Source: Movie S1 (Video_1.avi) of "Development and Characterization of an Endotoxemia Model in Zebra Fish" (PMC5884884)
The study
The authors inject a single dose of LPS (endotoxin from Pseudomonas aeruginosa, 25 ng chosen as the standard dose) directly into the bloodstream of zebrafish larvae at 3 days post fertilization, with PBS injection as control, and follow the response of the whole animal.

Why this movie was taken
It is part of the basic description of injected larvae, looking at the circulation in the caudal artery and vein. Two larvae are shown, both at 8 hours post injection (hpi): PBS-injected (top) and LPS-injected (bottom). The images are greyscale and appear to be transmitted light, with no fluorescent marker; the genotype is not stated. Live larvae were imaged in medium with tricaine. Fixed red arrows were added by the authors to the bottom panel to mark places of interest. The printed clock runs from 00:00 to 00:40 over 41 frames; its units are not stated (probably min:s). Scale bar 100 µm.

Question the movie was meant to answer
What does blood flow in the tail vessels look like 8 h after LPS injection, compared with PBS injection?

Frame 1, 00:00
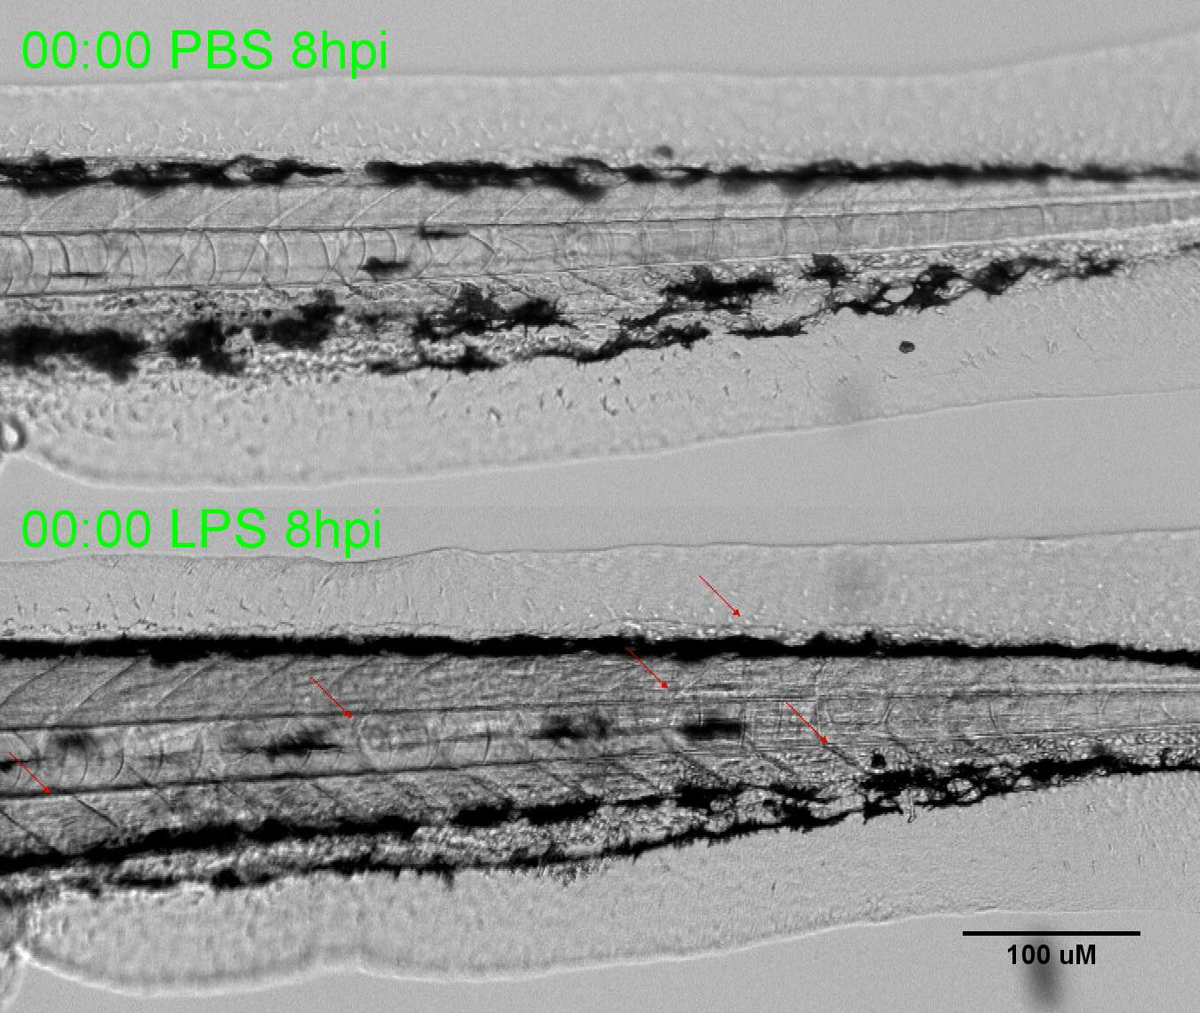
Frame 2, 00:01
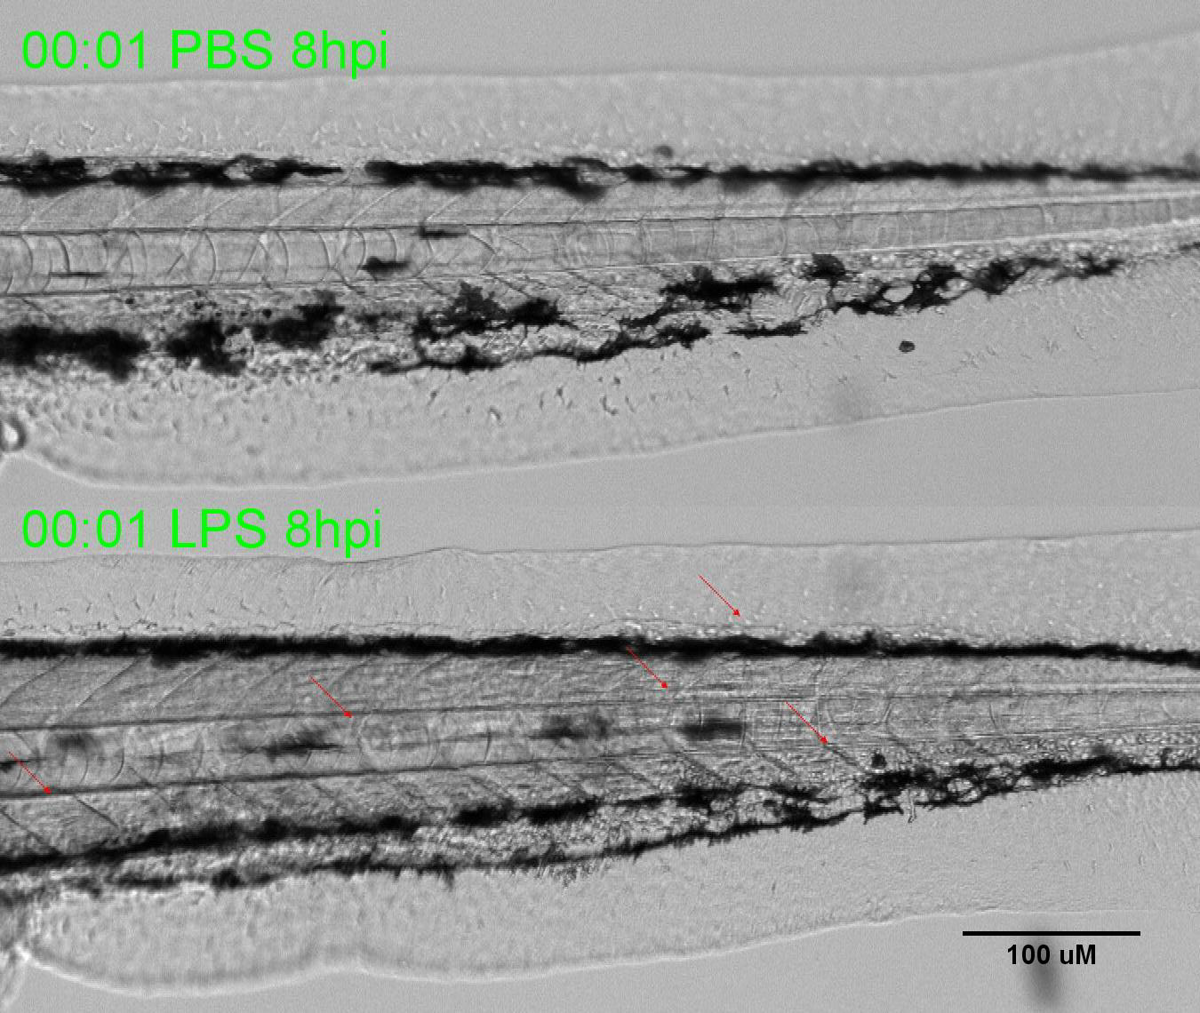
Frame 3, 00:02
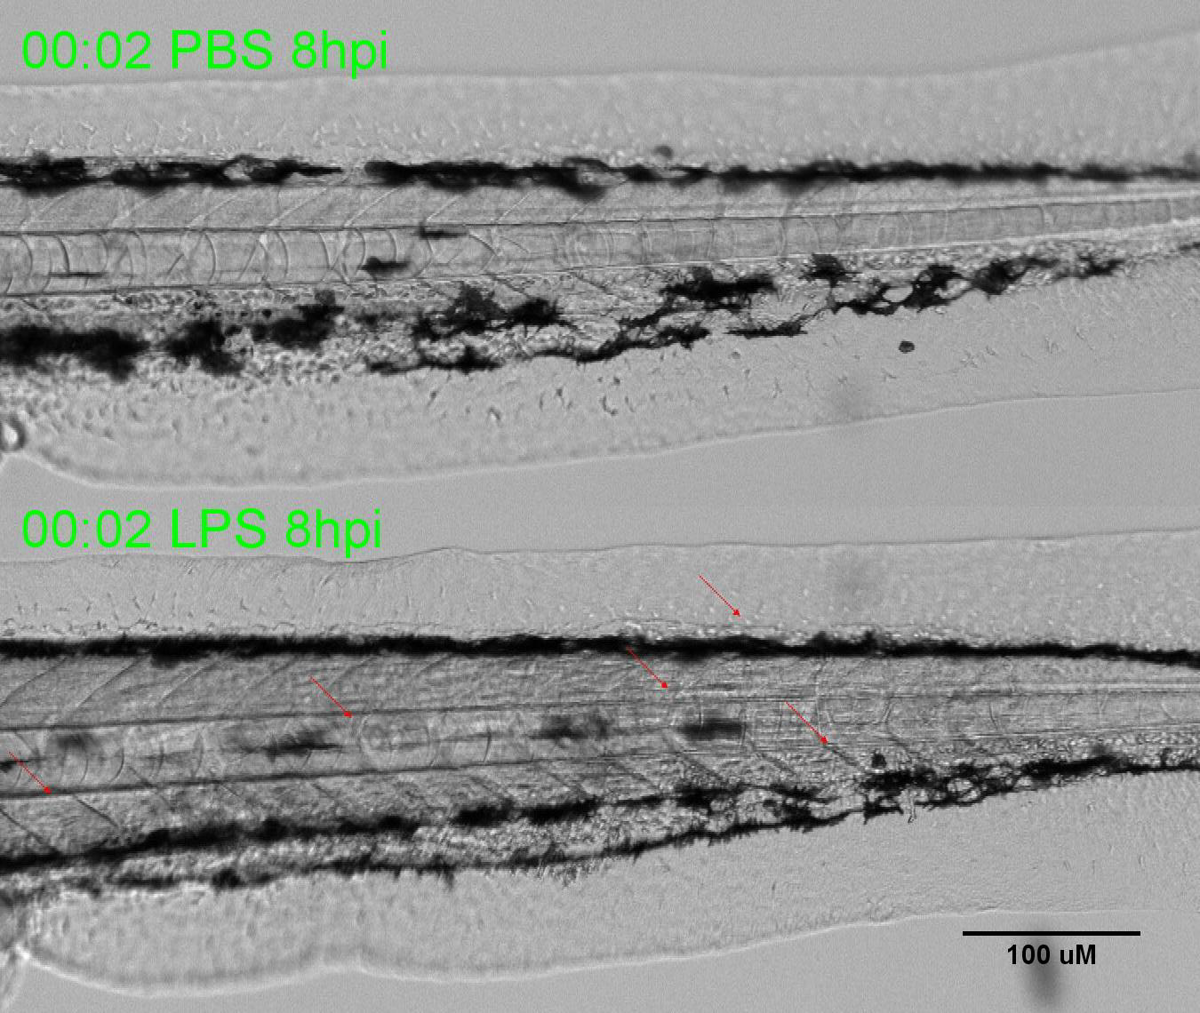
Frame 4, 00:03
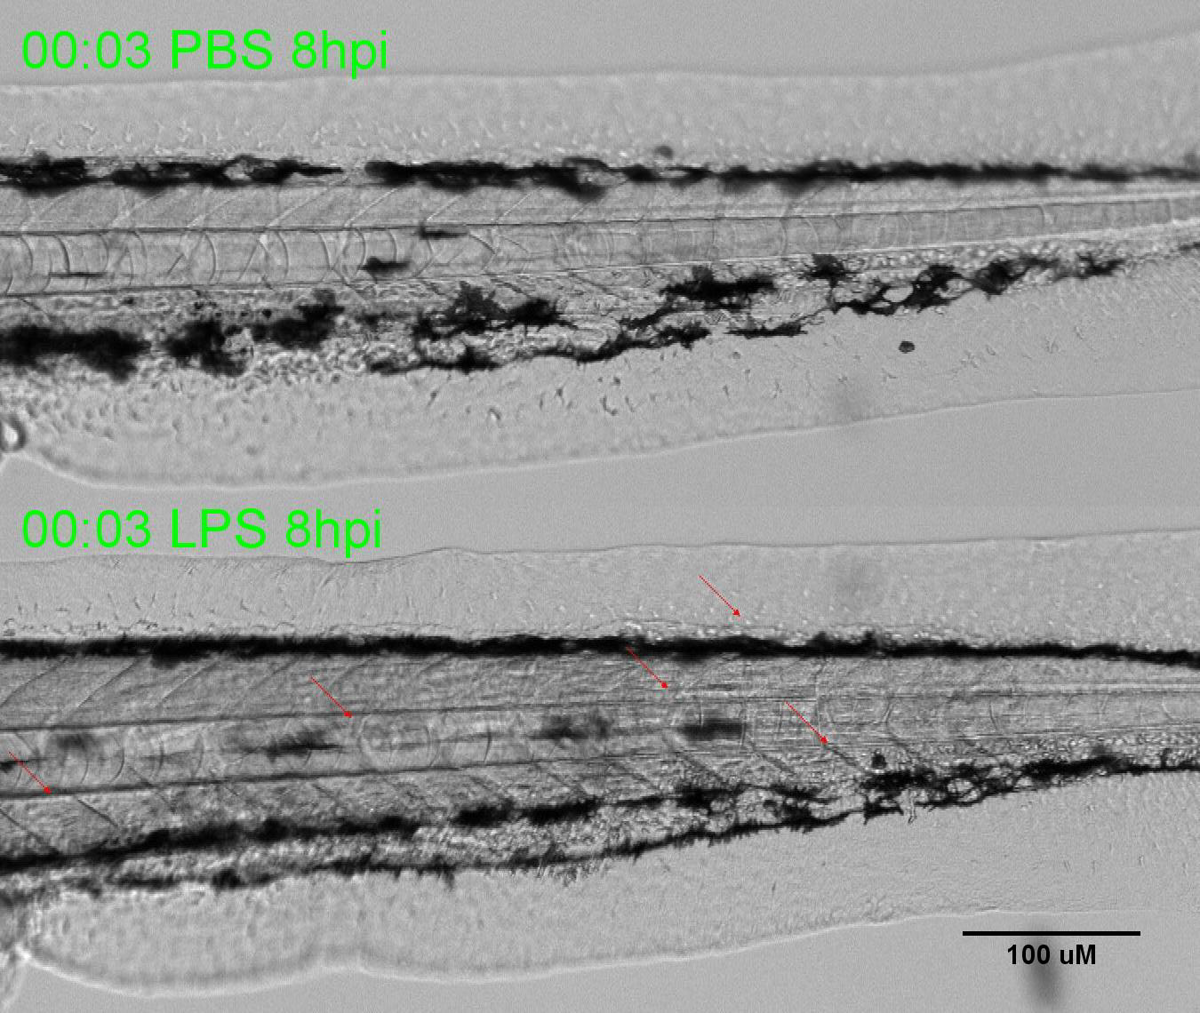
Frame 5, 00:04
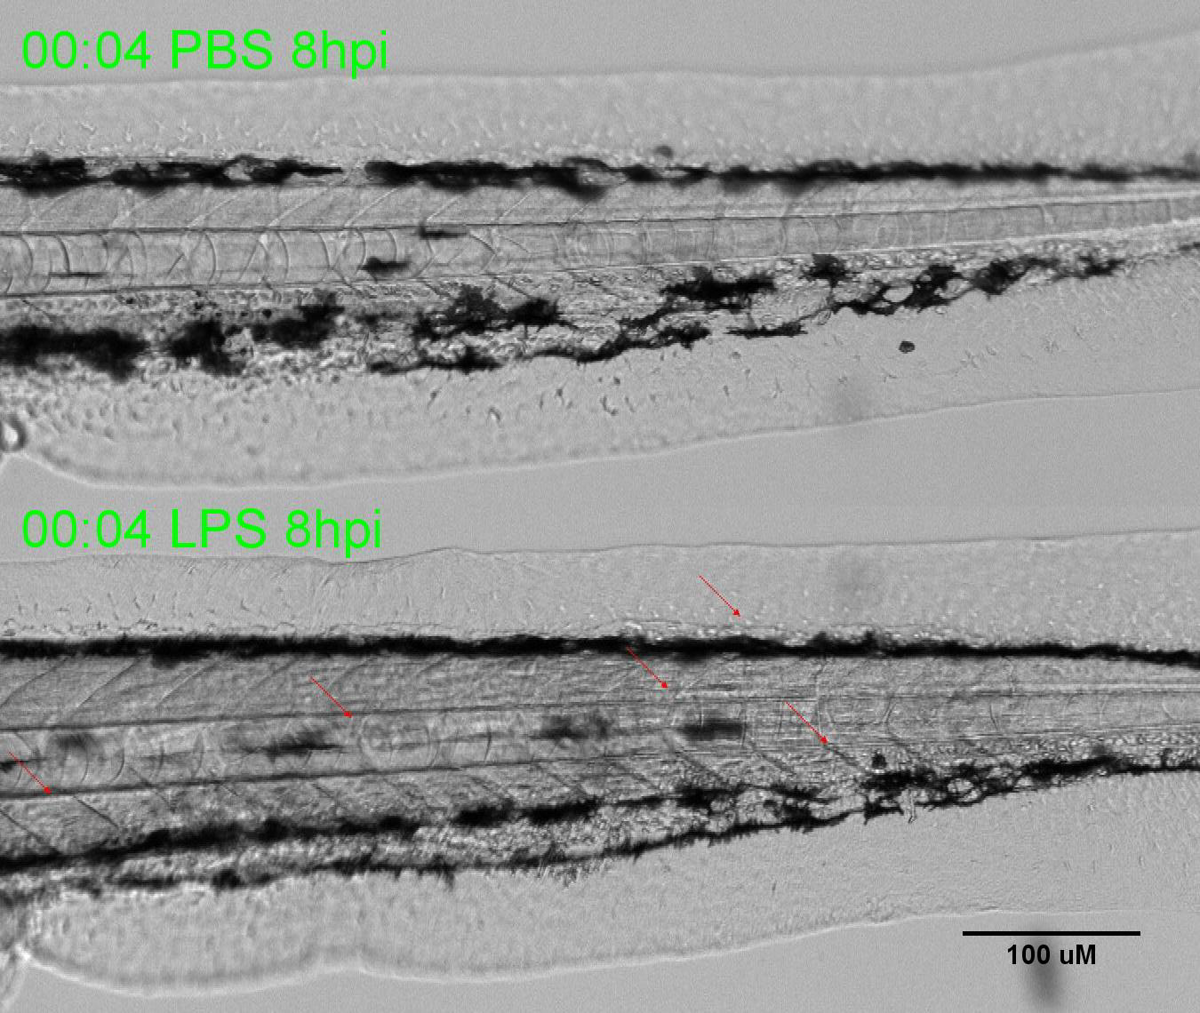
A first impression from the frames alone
Arterial blood hops tailward and recoils at distant sites together: a pulse without effective flow. Seen: a few separate arterial cells creep by small forward hops and partial recoils (back about 1 µm at 00:02, forward about 3-4 µm at 00:03, pause at 00:04). Net travel is about 40 µm near the head end. Cells at well separated sites often move in the same frame interval, while notochord and muscle stay still. Established: a beating heart drives arterial cells tailward in pulses. Inference: the heart probably still beats, and the failure lies in turning each pulse into net transport, through low stroke volume or high outflow resistance. The background does not describe this intermediate state between normal flow and arrest. The frames are probably about 1 s apart, so the rocking is undersampled.

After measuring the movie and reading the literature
Blood in an "obstructed" tail still pulses
In two endotoxin-injected fish larvae labelled as having obstructed circulation, the blood cells left in the tail artery are not at rest: they rock to and fro along the vessel in one steady rhythm, probably the heartbeat, with little or no net progress.

What could not be tested comes first. The heart is not in view, the frame interval is not stated and the beat is undersampled. So the link to the heartbeat is inference, one hop is not one beat, and the cause of failed flow is open.

Endotoxin-injected larvae in this study are scored as having normal or obstructed tail circulation; this movie is the 8-hour example. The control artery streams too fast to follow, while the LPS artery holds a few separate cells that can be tracked.

Those cells are not at rest. At the head end they jump tailward 2-5 µm, then recoil 0.5-2.2 µm, again and again, for about 40 µm in all; the reader's early frames are confirmed. Followed one by one, 8 of 9 arterial cells share a rhythm of 0.40 cycles per frame; the ninth peaks close by but is not significant. None of 66 windows placed off the artery carries it. Tissue moves less than 0.1 µm with a different rhythm. Body or stage movement is excluded.

A second larva, labelled obstructed at 24 hours, shows the same kind of motion: 5 of 9 artery windows share 0.318 cycles per frame, against 0 of 30 off the artery. That is 2 of 2 obstructed larvae, both chosen by the authors, and no claim is made beyond them.

"Together" needs qualifying. In the first larva amplitude falls from 1.37 to 0.23 µm, creep from 0.94 to 0.16 µm per frame, and phase changes by about 67 degrees from head to tail. The second larva shows neither a steady decline nor a phase shift. Cells stalled in three side-vessel sites show no rhythm, and one window by the group method was not significant. The gradient is thus a one-larva finding that may reflect cell depth.

The best explanation is a heart that still beats and whose residual pulse reaches nearly stagnant blood. At one frame per second the rhythm would alias 84-156 beats per minute, plausible for a larva. Weak output, distal resistance and leak remain possible causes. Edema and lowered junction genes fit but do not decide.

The paper reports obstruction and edema, not this motion, in the text found, Figures 1, 3 and 7 and the supplement. Reading the heartbeat from tail blood is established. What remains new is modest: in these two larvae "obstructed" does not mean standstill. Fast filming of heart and tail together in many larvae would decide it.

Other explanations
1. Stage, body or registration movement: under 2%. 0 of 66 (8 hpi) and 0 of 30 (24 hpi) off-artery windows carry the rhythm; tissue peak differs.
2. Splicing, repeated frames, compression: about 1%.
3. A non-cardiac rhythm (gut, vasomotion, jaw): about 7%. Not excluded because frame timing is unstated. Against: confined to the artery, regular, tailward bias.
4. Crawling leukocytes instead of carried cells: about 3% for the 8 locked cells. For C280, which starts, stops and fades, it stays possible, though its weak peak at 0.398 fits a carried cell.
5. Gradient due to cells at different depths or touching the wall, not a real fall in flow: about 50%. It rests on four windows of one larva, two of them equal, and did not repeat in the second larva.
6. Tricaine alone: about 5%. Methods give one tricaine bath for live imaging, and PBS and recovered larvae stream; it may deepen the state in sick larvae.

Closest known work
Nearest: PMC2664803 (opened): heartbeat read by power spectrum from pulsatile blood-cell motion in the zebrafish tail, also in drug-treated hearts. Same principle. Left as new: the pulse persists in LPS larvae scored as obstructed, with recoil and almost no transport.
PMC5884884 (opened, source): same larvae; yes/no obstruction only.
PMC9251365 (opened, passages): caudal artery pulsation equals heart rate, checked in one fish; mean 186/min at 3 dpf; healthy, flowing.
PMC3936829 (opened, passages): back-and-forth blood flow with edema in medaka after early cold, from regurgitation.
PMC11413934 (opened, passages): after hypoxic arrest heart rate recovers while stroke volume stays low; shows that beat and output can separate.
PMC8594921 (opened, passages): red-cell clots in the caudal vein plexus; no arterial rocking in the passages read.
PMC11676162, PMC13754749 (opened, keyword checks only): later LPS larval models; no matching tail-flow account found.
Ten searches found no account of this residual pulse in LPS larvae; absence from title/abstract search is weak evidence.

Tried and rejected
Tissue drift as the source: rejected. Rhythm in two segmental-vessel sites and one dorsal-vessel site: not found (peaks 0.26-0.48, |r| with artery up to 0.14); plexus strips likewise, within the 0 of 66. Tailward delay of the pulse as a general feature: dropped, because the second larva shows none. My earlier statement that C280 is simply unlocked is softened: weak, not significant in a free search. My earlier label "lead cell" was wrong; it is the most headward tracked cell. The last frame of track C2 in a check jumped to another cell; retracked in a check. A first run of the added tests returned no output and was repeated. True heart rate and per-beat displacement: not recoverable. Control flow speed: not measurable by this tracking.

